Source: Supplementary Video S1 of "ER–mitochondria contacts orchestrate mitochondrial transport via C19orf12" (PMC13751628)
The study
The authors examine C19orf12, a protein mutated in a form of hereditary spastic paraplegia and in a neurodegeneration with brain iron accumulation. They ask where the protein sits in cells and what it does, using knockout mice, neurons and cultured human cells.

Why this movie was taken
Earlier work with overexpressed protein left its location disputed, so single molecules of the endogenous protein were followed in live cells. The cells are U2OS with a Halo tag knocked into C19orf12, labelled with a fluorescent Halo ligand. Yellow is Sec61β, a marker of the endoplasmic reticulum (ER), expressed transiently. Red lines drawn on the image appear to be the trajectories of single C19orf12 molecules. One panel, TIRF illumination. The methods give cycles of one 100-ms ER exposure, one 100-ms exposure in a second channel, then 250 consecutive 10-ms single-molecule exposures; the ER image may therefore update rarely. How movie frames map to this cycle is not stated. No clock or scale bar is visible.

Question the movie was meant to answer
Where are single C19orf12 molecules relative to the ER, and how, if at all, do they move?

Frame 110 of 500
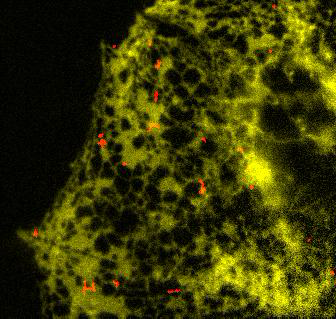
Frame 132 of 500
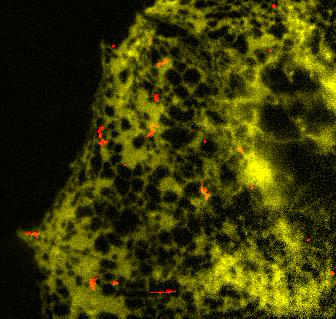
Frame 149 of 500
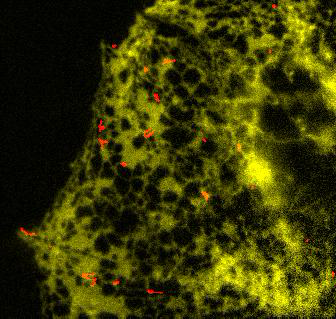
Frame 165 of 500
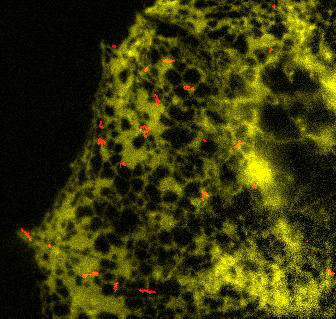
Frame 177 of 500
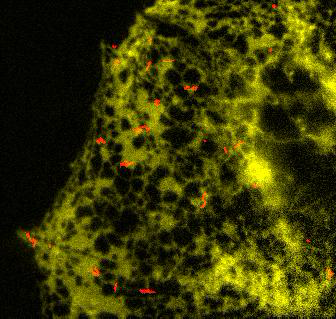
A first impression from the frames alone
Two C19orf12 molecules in one faint lane creep in turn toward the cell edge. Seen: the first molecule starts at the interior end of the lane and advances outward in nearly straight stretches separated by pauses until about frame 257, covering several gap widths with only small reversals. A second starts in the same lane near frame 200, dwells, then creeps the same way from about 286 to 385. My notes described stop-and-go diffusion and the summary said no shared direction appears; locally, two molecules do share one. Inference: the lane may be biased, either because a thin ER tubule or contact slides along the cytoskeleton under the frozen ER image, or because both ride a slow carrier. With two molecules, unbiased one-dimensional diffusion is still possible.

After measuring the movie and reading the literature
Two molecules share a lane, probably by chance
Two single C19orf12 molecules in one dim strip both ended up further left, but they moved back and forth like ordinary diffusing membrane proteins, so the shared direction is more likely chance than transport, though two tracks cannot settle it.

What cannot be tested comes first: there are two tracks, one lane and one cell. Video S2 shows the same cell and tracks, no raw coordinates exist, and Fig. 4d could not be viewed. One test also went mildly against me. Allowing for selection among nine touching mobile pairs, diffusion produces a common drift this strong in 4.8% of simulations.

The observation itself partly holds. Two molecules are drawn at once in the strip, from frame 197 to 239, and 2 of 2 end further left, by about 47 and 22 pixels. Part of the impression is graphical. Each line keeps about 29 past positions, so its tail shrinks after the molecule is gone; the true ends are near frames 239 and 358, not 257 and 385. Rebuilt head positions, checked on simulated tracks, show that both molecules fall back by about 10 pixels at some point, whatever reconstruction setting is used.

The motion looks diffusive. Squared displacement grows nearly in proportion to time (exponents 0.99 and 0.95) and successive steps show no consistent persistence. Among 27 mobile tracks in the cell, net displacements match simulated diffusion (r.m.s. 1.22 versus 1.26), and long moves of +36, +35 and +24 pixels run the other way. Still, the lane pair is the most extreme of the nine, and track 1 alone looks nominally biased. A weak local bias is not excluded.

A single carrier is less likely. While both molecules were in the lane both moved left overall (-17 and -6 pixels), but their steps were not coordinated (correlation -0.21 and -0.52, from few independent steps). If frames are 10 ms and pixels 110 nm, both assumed, track 1's net speed of 3.7 um/s exceeds typical kinesin-1 vesicle speeds, while diffusion coefficients are ordinary for ER membrane proteins.

One side finding is seen: the lane is nearly free of Sec61beta signal, 18 grey levels against 82 under all other tracks and 6 outside the cell, with the other tracks well registered. Track 1 starts within 0-2 pixels of a mitochondrion and leaves it. A thin or high tubule is my inference; cause is untested.

The source paper says the molecules diffuse along ER tubules and, in the passages read, claims no direction. The nearest opened work, on VAPB (PMC10830423), describes the same kind of motion. I put chance at about 70% and an outward-biased lane at about 10%. Interest is low.

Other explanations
1. One moving carrier for both (sliding ER tubule or contact): about 8%. For: both net moves are left even during the shared time (frames 197-239: -16.6 and -5.5 px), and the ER image is frozen (frame 1 versus 500 correlation 0.9993), so sliding would be invisible. Against: during those 43 frames their steps do not move together (correlation -0.21 at lag 5, -0.52 at lag 10, few independent steps), and in frames 221-239 track 1 moved left 11 px while track 2 moved right 3 px. 

2. Local bias of the lane without a shared carrier, e.g. membrane flow: about 10%. For: selection-corrected p = 0.048. Against: exponents near 1, retreats in both, two tracks only.

3. Kinesin-driven motion through Miro1-Kif5b: about 4%. For: the paper proposes that complex (Supplementary Fig. S6). Against: no processive run; if frames are 10 ms, track 1's 3.7 um/s exceeds Rab6 vesicle means of 1.2-1.7 um/s, where above 3 um/s was very rare in controls (PMC7710357). Weaker if frames are slower.

4. Guidance by a mitochondrion: about 5% as the cause of direction. Seen: track 1's first 20 samples lie 0-2 px from a mitochondrial tubule, then it leaves, ending 14-18 px away; track 2 has a median distance of 9 px. 

5. Linking error or drift: about 3%. All other tracks sit best on ER at about zero shift, against a global offset; raw molecule images are unavailable, so relinking within a track is untested.

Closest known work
Nearest opened: PMC10830423 (VAPB, passages): single ER-tether molecules diffuse in tubules and slow at mitochondrial contacts. Same kind of motion, different protein; no shared direction in the passages read.
PMC13751628 (source, passages): same data, states diffusion along ER tubules; no direction.
PMC10432226 (passages): ER membrane protein spreading fits D about 1.3 um2/s; notes directed flow with tubule growth is possible, of unestablished magnitude.
PMC11318672 (passages): mitochondria hitchhike on moving ER tubules; bears on the carrier rival, no single ER molecules.
PMC7710357 (passages): vesicle speeds for comparison.
PMC13056362 (aTrack) found by search, not opened: a tool to test directed motion.
Left as new: nothing established; only an untested hint of bias in one lane (2 tracks).

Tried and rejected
Range-based drift scores from tails dropped because they blow up for immobile tracks. Distance-to-edge change (+8 and +2 px for the pair; over the field 7 of 27 outward beyond 5 px, 11 inward) is little use in the lane because dark interior shapes the edge mask; taken at face value it weakens 'toward the cell edge'. Direction agreement over all 14 touching tracks (8 positive, 6 negative cosine) included near-immobile ones; replaced by the 9 mobile pairs. My earlier statement that a common carrier would be excluded by frames 221-240 was too strong, since over the whole overlap both net moves are left. A channel offset: tested, all other tracks register at about zero shift. Video S2 rejected as a replicate.

